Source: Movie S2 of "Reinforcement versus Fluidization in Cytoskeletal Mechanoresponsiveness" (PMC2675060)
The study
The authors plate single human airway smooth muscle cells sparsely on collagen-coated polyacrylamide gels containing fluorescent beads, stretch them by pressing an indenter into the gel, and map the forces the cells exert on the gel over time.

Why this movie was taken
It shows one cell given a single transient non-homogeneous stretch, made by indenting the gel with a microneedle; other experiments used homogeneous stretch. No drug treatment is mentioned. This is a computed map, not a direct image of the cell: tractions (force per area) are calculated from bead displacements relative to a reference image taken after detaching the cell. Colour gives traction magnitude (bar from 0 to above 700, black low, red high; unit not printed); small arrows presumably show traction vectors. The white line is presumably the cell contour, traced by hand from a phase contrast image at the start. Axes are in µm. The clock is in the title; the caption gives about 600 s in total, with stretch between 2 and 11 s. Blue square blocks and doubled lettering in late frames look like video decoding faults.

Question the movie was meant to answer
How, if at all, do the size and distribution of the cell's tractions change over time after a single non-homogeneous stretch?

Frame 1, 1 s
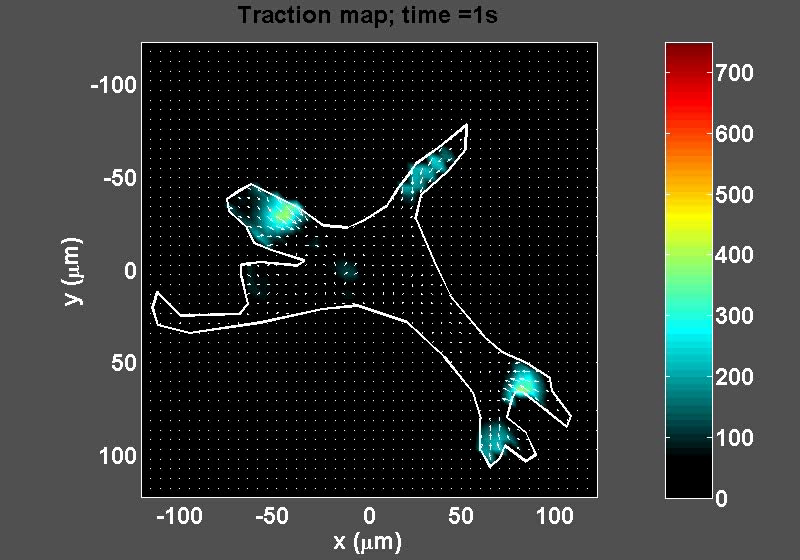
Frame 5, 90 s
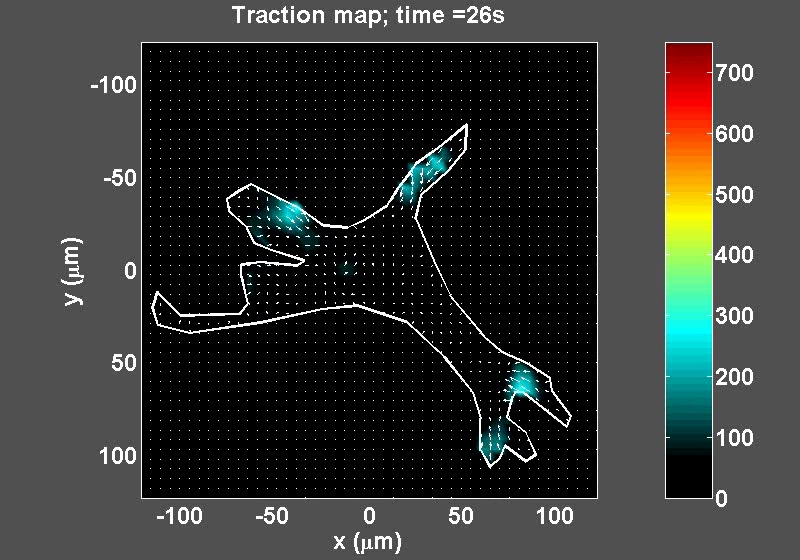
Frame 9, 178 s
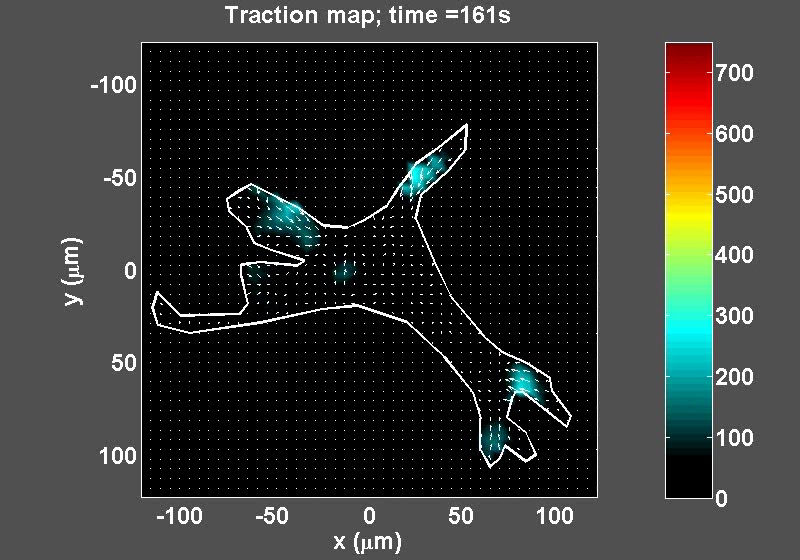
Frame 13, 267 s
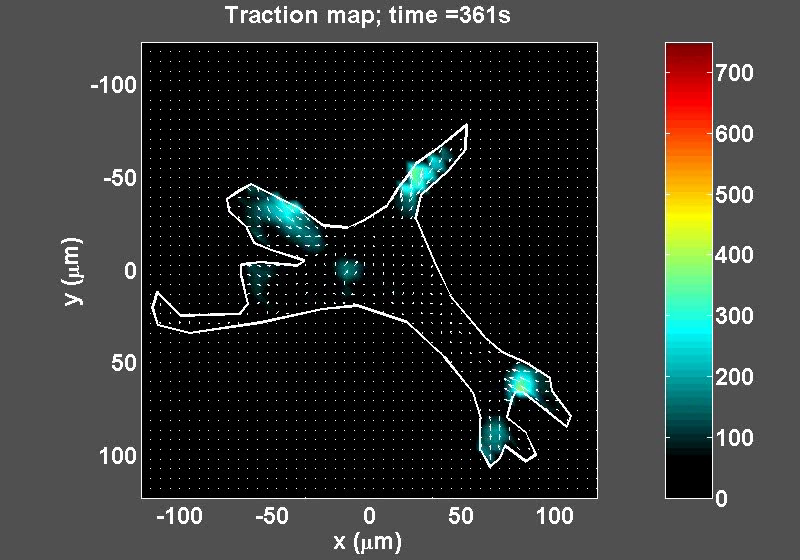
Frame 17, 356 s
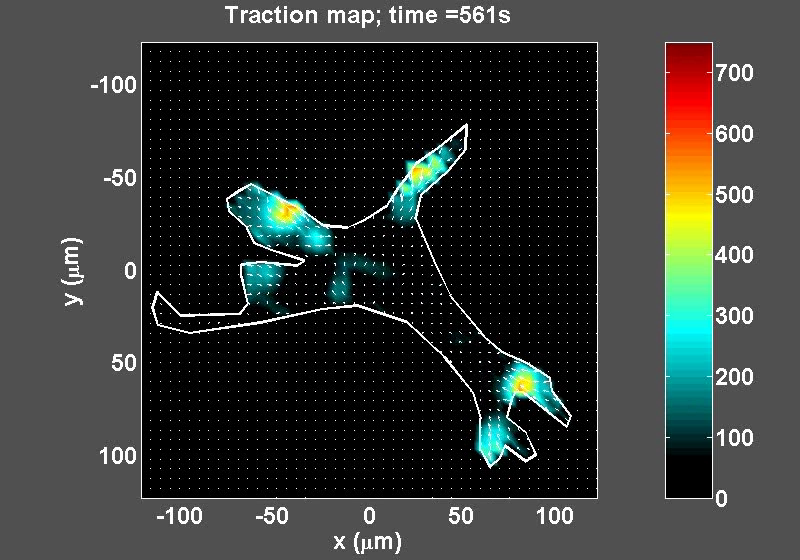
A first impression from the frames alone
Recovery starts with a long lag, then accelerates past baseline instead of levelling off. Seen: from 12 s to 161 s on the movie clock, total visible traction stays near three-fifths to two-thirds of rest. It regains rest at about 311 s and is about two and a half times rest at 611 s, with no plateau. Inference: simple relaxation back to a set point would be fastest at first and then slow. This lag and acceleration suggest a second process, such as delayed contractile activation, adhesion strengthening that feeds back on tension, or unrelated drift in tone. The companion homogeneous-stretch cell did not overshoot.

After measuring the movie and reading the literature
Stretched cell's force stalls, then climbs past rest
After a brief needle-made stretch, this one muscle cell's pull on its gel stayed weakened and flat for about two and a half minutes, then climbed unevenly, with one abrupt jump, to well above its starting strength by ten minutes.

An airway smooth muscle cell that is briefly stretched loses part of its pull on the gel and then regains it. The source paper's point is that after a local, needle-made stretch cells end up pulling harder than before. The first reader noticed that in this movie the regain stalls, then speeds up.

The pixels support that for one cell. Visible traction is 0.61-0.68 of rest from 12 to 161 s, reaches rest at 311 s and is 2.58 times rest at 611 s. The display hides low traction, which matters: in Movie S1, where the authors plot the contractile moment, my decoding made the early deficit far too deep. I therefore also used only pixels visible in every frame. They stay at 0.75-0.78 through 161 s, return to rest at about 361-411 s and reach 1.67. The stall and overshoot survive; the size shrinks.

The rise is not smooth. One interval, 411 to 461 s, adds 47% to the visible sum, at all four main sites, and the next adds about 5%. Leaving the jump out, the later rise is still about twice as steep as the earlier one. Three of four sites fell at first; the upper-right barely did, yet doubled.

The overshoot is the paper's headline, with this movie cited for it. The stall is not in the text, and Fig. 4a, the mean of five such cells, shows the opposite shape: fastest first, back at rest by about 60 s. Fig. 4c, nine cells stretched for 30 s, does show a shoulder and late steepening. This cell may be a slow member of a small, variable group.

A second process is a fair inference but untested here. Relaxation to the old set point does not overshoot, and the group overshoot under repeated stretch is absent with a tyrosine phosphatase inhibitor, calcium chelation or channel block. The movie cannot choose between contractile activation, adhesion strengthening and a chance contraction. Unstretched cells were flat on average, which does not clear one cell. The jump looks more additive than multiplicative, which leaves room for a focus or reconstruction change, and tractions are forced to zero outside the outline, so drift cannot be inspected. S1 did not overshoot in its plotted moment, but it is one other cell with another stretch.

My judgement: observation confirmed with smaller numbers, interpretation partly supported, a single-cell variant of a published effect. Traces of the authors' individual needle cells would settle whether the delay recurs.

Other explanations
1. Spontaneous contraction or tone change unrelated to the stretch (about 0.25). For: late onset; all sites jump together. Against: unstretched cells flat on average (Fig. 3a, n = 9) and the needle group overshoots; means do not exclude it in one cell.
2. Focus, registration or reconstruction change inflating tractions, wholly or in the jump (about 0.15). For: the jump at all sites; the lowest consecutive-map correlation after the stretch, 0.84 against 0.87-0.95; a regression across the jump gives slope 1.01 and offset +46 units, which looks additive, though regression with noise flattens slopes. Weak traction also grows in the cell middle. Against: rise also before and after the jump; unequal gains by site. Tractions are confined to the outline, so far-field drift is uncheckable.
3. Display threshold creates the lag (below 0.05 as whole cause). For: in S1, decoding gave 0.04-0.22 where the plotted moment was 0.20-0.40, so it can deepen and fake a lag. Against: the flat phase persists in pixels never below threshold.
4. Simple relaxation to the old set point: does not fit this cell, because of the overshoot.

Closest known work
Nearest, opened: PMC2675060 (source). Same: needle stretch, prompt drop, overshoot. Different: its n = 5 mean has no lag. Left as new: only the flat phase, the stepped late rise and the site differences in 1 cell.
PMC5344679 (opened, passages): homogeneous stretch, mouse airway smooth muscle; 65% drop, 101% by 300 s, plateau at 73% without zyxin; no overshoot in those passages.
PMC2917357 (opened, passages): bladder smooth muscle, homogeneous stretch, drop then gradual recovery.
PMC6299284 (opened, passages): fibroblasts held stretched about 10 min; drop on release, climb towards rest, high cell-to-cell variability.
PMC5780514 (opened, passages): local pillar deformation; one cell kept stable strain energy with patches of reinforcement and relaxation, so uneven sites are a known kind.
PMC5477492 (abstract only): local RhoA activation raises traction across the cell.
Eight searches of openly licensed titles and abstracts found no paper describing a flat phase then accelerating overshoot; this is a limited search.

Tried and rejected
First decoding without a saturation filter counted outline and grid pixels and hid the dip; replaced in a check. Pseudo-moment (traction times distance from centroid, direction ignored) gave the same shape: 0.57 at 12 s, 1.00 at 361 s, 2.35 at 611 s. Frames 19-28 not used because of decoding faults. Repeated frames rejected: consecutive maps correlate 0.78-0.95, not 1. Positive control: S1 early decoded sums correlate 0.95 with the plotted moment but underestimate low values, and later overshoot it by about 10%. Arrow lengths not used because per-frame scaling is unknown.

